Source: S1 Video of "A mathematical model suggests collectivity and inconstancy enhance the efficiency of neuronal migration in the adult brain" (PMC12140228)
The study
The authors build a mathematical model of neuroblasts (immature neurons) and the astrocytes around them, and run computer simulations of how the neuroblasts travel. They also film living neuroblasts in culture, partly to guide the shape and timing used in the model.

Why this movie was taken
It is the basic live recording of one neuroblast on its own. Tissue from the ventricular-subventricular zone, where new neurons are made after birth, was taken from Dcx-DsRed mice and cultured in Matrigel. DsRed (magenta) identifies neuroblasts and shows the cell's shape; Hoechst 33342 (cyan) labels the nucleus. A migrating neuroblast typically has a soma (cell body) and a long leading process. No treatment is described. Single panel; one image every 4 min for 128 min, clock at upper right in h:min (00:00 to 02:08). Scale bar (upper left) 10 µm.

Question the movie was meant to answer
How do the position and shape of a single neuroblast, including its soma, nucleus and leading process, change over about two hours?

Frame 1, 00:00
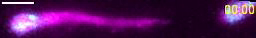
The neuroblast is stretched out and polarized, with its nucleus at the rear and a leading process pointing along the path it will probably take. DsRed under the doublecortin promoter fills the cytoplasm and marks it as an immature neuron. Hoechst places the nucleus in a soma about 9 µm long, which it nearly fills, so moving the soma largely means moving the nucleus. The leading process runs roughly 40 µm ahead and tapers to a faint tip, with no obvious trailing process.

In other work, such cells move by saltation: the leading process extends and explores, a swelling containing the centrosome forms ahead of the soma, and then dynein pulling on microtubules and actomyosin contraction, often at the rear, bring the nucleus forward in a jump before the cell rests. The film asks how extension and nuclear movement are timed in one cell, here in Matrigel without a visible chain of neighbours.

One frame cannot show motion, but the long process and rear nucleus fit a cell that has extended and not yet brought its soma up. The process is broad just ahead of the nucleus, which could be an early swelling or simply its normal base. Another Hoechst-labelled nucleus lies about 15–20 µm beyond the tip, probably a separate cell.

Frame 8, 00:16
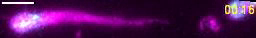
The neuroblast is in its resting phase: the nucleus stays put while the leading process is remodelled. The soma does not advance measurably over 16 min beyond small frame-to-frame shifts shared by the neighbouring nucleus. The process keeps its reach of about 40 µm, but its thick, DsRed-filled part draws back step by step by about 3–4 µm, leaving a longer, fainter filament at the front. Cytoplasm is probably leaving the distal process while a thin tip remains extended, perhaps held by adhesion to the Matrigel. Partial retraction, or the tip leaving focus, could look similar.

The broad region ahead of the nucleus persists but does not pinch off as a distinct swelling, so it could still be just the normal base of the process. From its side, about 10 µm ahead of the nucleus, a faint DsRed strand leads at 00:12 to a small bright spot; by 00:16 the strand has faded and the spot remains. The cell may have put out a brief side protrusion, although a fragment lying against it could look the same.

A rounded DsRed-positive body of about 6 µm passes beyond the tip, travelling roughly 13 µm in the last 4 min without a clear Hoechst nucleus. It is probably part of another cell or a fragment, and the neuroblast shows no clear response to it.

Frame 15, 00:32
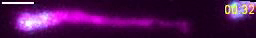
The neuroblast has switched from drawing back to extending its leading process, and its nucleus is starting to follow. By 00:20 the faint distal filament has refilled with DsRed, so the earlier withdrawal of cytoplasm was temporary. The tip then advances about 6–7 µm, mostly by 00:28, before pausing with a blunt, bent end that resembles a growth cone probing the Matrigel. Such growth probably relies on actin polymerization at the tip and microtubules extending behind it.

Meanwhile, the front of the Hoechst-labelled nucleus advances about 3 µm and its rear about 2 µm, while the neighbouring nucleus ends near its 00:16 position. The nucleus therefore becomes slightly longer and its front blunter, as if pulled forward. Dynein acting on microtubules is a plausible source, although rotation or squeezing could also change its outline. This is a creep rather than a full saltatory jump: the tip gains more ground than the soma, so the whole cell lengthens. No distinct swelling has separated from the broad process base.

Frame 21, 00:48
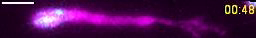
The neuroblast is now bringing its soma forward while its growth cone continues to explore. After little movement until 00:36, the soma's rear advances about 5 µm by 00:48, mainly in two steps (00:36–00:40 and 00:44–00:48). The thick process shaft keeps its position, so this is nuclear translocation rather than drift.

The rear gains more ground than the front, and the nucleus regains a shorter outline after its earlier stretch. This would fit actomyosin contraction behind it, perhaps joined by dynein pulling, although neither is labelled and elastic recoil could contribute. The shaft ahead becomes thicker and brighter with DsRed, probably because cytoplasm is pushed into it. By 00:48 DsRed also bulges into a distinct varicosity about 4 µm wide where the thick shaft meets the growth cone, perhaps where that cytoplasm collects. The broad region just ahead of the nucleus still forms no clearly separate swelling.

The blunt tip opens into a faint, branched growth cone, fans out, then sends one branch farther ahead. Its reach increases by about 11 µm overall, so extension and soma movement overlap. The neighbouring nucleus also moves away, suggesting that its cell is migrating.

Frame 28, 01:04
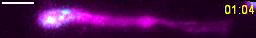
The neuroblast has slowed from stepwise translocation to a creep, while its growth cone changes form more than it advances. The soma's rear and the Hoechst-labelled nucleus gain only about 1.5–2 µm in 16 min, compared with about 5 µm in the interval before. The apparent setback at 00:52 is shared by the soma, the process and the neighbouring nucleus, so it is drift rather than retreat. The nucleus moves with little change in length, suggesting that pulling from ahead and pushing from behind are now weak or balanced.

The branched growth cone merges into a broader, fainter, blunt-ended sheet. Its reach increases by about 2 µm at most, so it is probably exploring through actin remodelling rather than extending strongly.

The DsRed-filled varicosity where the thick shaft meets the growth cone becomes slightly wider and rounder. It stays nearly fixed as the nucleus approaches, perhaps at an adhesion site or where cytoplasm accumulates. At over 20 µm ahead of the nucleus, it is unlikely to be the classic centrosome-containing swelling, which usually forms near the soma.

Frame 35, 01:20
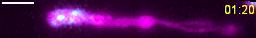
The neuroblast has resumed moving its soma in small steps, while its growth cone tests and drops a side branch. Measured against the nearly fixed varicosity, the soma's rear and the Hoechst-labelled nucleus advance about 3 µm, mainly at 01:08–01:12 and 01:16–01:20, with a pause between. The nucleus keeps roughly its length but lines up better with the process, as if drawn into its axis, so front pulling and rear contraction are probably balanced.

DsRed now gathers into a rounder swelling just ahead of the nucleus, set off by a slight narrowing. Its place fits the classic centrosome-containing swelling better than the distal varicosity does, but cytoplasm squeezed forward by the nucleus could look the same, and the centrosome is unlabelled.

The growth cone forks, and by 01:16 raises a side branch of about 4 µm that is gone by 01:20. The forward branch persists, gains about 3 µm and ends in a DsRed-filled knob, suggesting that the cell is favouring its existing direction.

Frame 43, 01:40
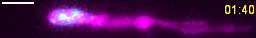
The neuroblast has returned to a phase in which its soma rests while its leading process extends and probes, as the stationary phases of such cells are described in other work (PMC7838331). Against the varicosity, the soma's rear gains less than 1 µm in 20 min, about the size of the frame-to-frame jitter. The DsRed swelling ahead of the nucleus also stays put, so it has neither moved forward as a classic centrosome-containing swelling would nor clearly drawn the nucleus in, leaving its identity open.

The growth cone does the moving: its knob flares at 01:24, then thins into a forked end that reaches the edge of the field, at least 4 µm farther ahead, by 01:28. It withdraws slightly by 01:32 and holds, a net gain of about 3 µm. Behind it, the split shaft narrows to one main strand, sprouts a small protrusion at 01:36 and widens into an 8–9 µm sheet by 01:40, probably through renewed actin protrusion along the shaft.

A short side branch leaves the varicosity at 01:32 and fades by 01:40. Probing is therefore not confined to the tip, though the original direction still wins.

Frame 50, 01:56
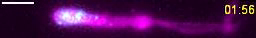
The neuroblast is moving its nucleus again as its growth cone pulls back and probes sideways. Against the varicosity, the soma's rear gains about 2 µm, in two small steps at 01:40–01:44 and 01:48–01:52. The bright body of the Hoechst-labelled nucleus advances by a similar 1.5 µm, so it is carried forward without lengthening much. A narrow Hoechst tongue at its front, already faint at 01:40, brightens and by 01:52–01:56 reaches farther into the DsRed swelling, while the swelling's far edge stays fixed. The nuclear front therefore seems to be squeezing gradually into the swelling, whose outline begins to flatten. Dynein pulling from ahead together with rear contraction would fit, although a tilting nucleus could look similar.

The growth cone holds until 01:44, then loses about 4–5 µm of reach by 01:48 as its thin tip collapses into a broad, faint sheet. The sheet narrows again, and the end becomes a knob that sends out a nearly perpendicular branch, about 3 µm long at 01:52 and at least 6 µm at 01:56. A second, brief protrusion leaves the shaft just behind the varicosity at 01:52 and has almost gone by 01:56. The cell may be sampling a new direction, but the soma still follows the original axis.

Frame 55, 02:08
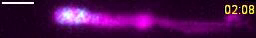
The neuroblast ends the film with its soma nearly at rest while its growth cone still tests two directions. Against the varicosity, the soma's rear gains less than 0.5 µm, within frame-to-frame jitter, and the front of the Hoechst-labelled nucleus makes no clear gain either. The narrow point at that front persists to 02:00 and is blunter and fainter from 02:04, but Hoechst signal remains inside the region of the DsRed swelling. Meanwhile, the swelling loses its distinct outline and its DsRed spreads along the shaft by 02:08. This suggests the nucleus is displacing cytoplasm forward, and weakens the idea that the swelling is a discrete centrosome-containing structure, though without a centrosome marker this remains a guess.

The growth cone sends a faint forward branch about 4 µm farther by 02:04, ending in a small knob that fades by 02:08. The side branch slants forward and its base fills steadily with DsRed, so cytoplasm now favours it, although the clock hides its end.

Over the two hours, the soma has advanced by small steps and pauses rather than one large jump, sometimes overlapping with tip growth.

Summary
The neuroblast migrates by extending a leading process ahead and bringing its nucleus-filled soma along behind, with the two movements only loosely coupled. Until 00:16 the soma rests while DsRed-filled cytoplasm withdraws from the distal process. The process refills by 00:20 and extends by 00:28, and the nucleus begins to creep and lengthen. The largest soma advance, about 5 µm at the rear, comes between 00:36 and 00:48 while the growth cone branches and extends. Soma movement slows to 01:04, resumes in small steps to 01:20, rests to 01:40, advances about 2 µm by 01:56 and nearly stops by 02:08. Meanwhile the growth cone repeatedly forks, spreads, withdraws and sends out side branches. A DsRed-rich varicosity, clear from 00:48, stays nearly fixed as the nucleus approaches it. Dynein pulling from ahead (PMC7362644) and actomyosin contraction behind (PMC7838331) probably move the nucleus, as known from other work, but neither is labelled here.

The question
The movie answers the question clearly for this cell's outline and only partly for how its movements are coupled. From 00:00 to 02:08 the soma's rear advances about 14 µm, averaging roughly 6–7 µm/h, in steps and pauses. The nucleus moves with it and changes length on the way: about 10 µm at the start, 12 µm at 00:32–00:36, shorter at 00:44, above 12 µm again by 01:16 and about 11 µm at the end. It stretches and shortens rather than simply elongating. The leading process persists throughout and grows from about 40 to 50 µm, its tip leading the soma (00:00, 00:32, 01:04, 01:40). Late tip length is less certain because the end is faint and near the clock and field edge. One cell imaged every 4 min cannot establish typical timing, forces or whether extension triggers nuclear movement.

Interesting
1. The varicosity stays nearly fixed from 00:48 to 02:08 while the nucleus closes from about 25 to 17–18 µm behind it. It could be an adhesion site or a cytoplasmic store. Its stability is clear, but its identity is a guess. Labelled paxillin, microtubules and mitochondria, or local laser cutting, could separate these.

2. The swelling ahead of the nucleus appears by 01:20. A faint Hoechst tongue at the nuclear front reaches its rear edge from about then, enters more clearly between 01:44 and 01:56, and the swelling spreads along the shaft by 02:08. The nucleus may be displacing cytoplasm rather than following a discrete centrosome-containing swelling. Confidence is low to moderate. A centrosome marker with three-dimensional imaging, plus dynein or myosin II inhibition, would test this.

3. Side branches arise from the tip, the varicosity and the shaft, and most fade within 4–8 min, yet from 01:56 to 02:08 cytoplasm enters a side branch at the tip. Filling could precede a turn. The branching is clear, the prediction weak. Longer filming in a wider field, with F-actin and microtubule reporters, could show whether filled branches steer the soma.

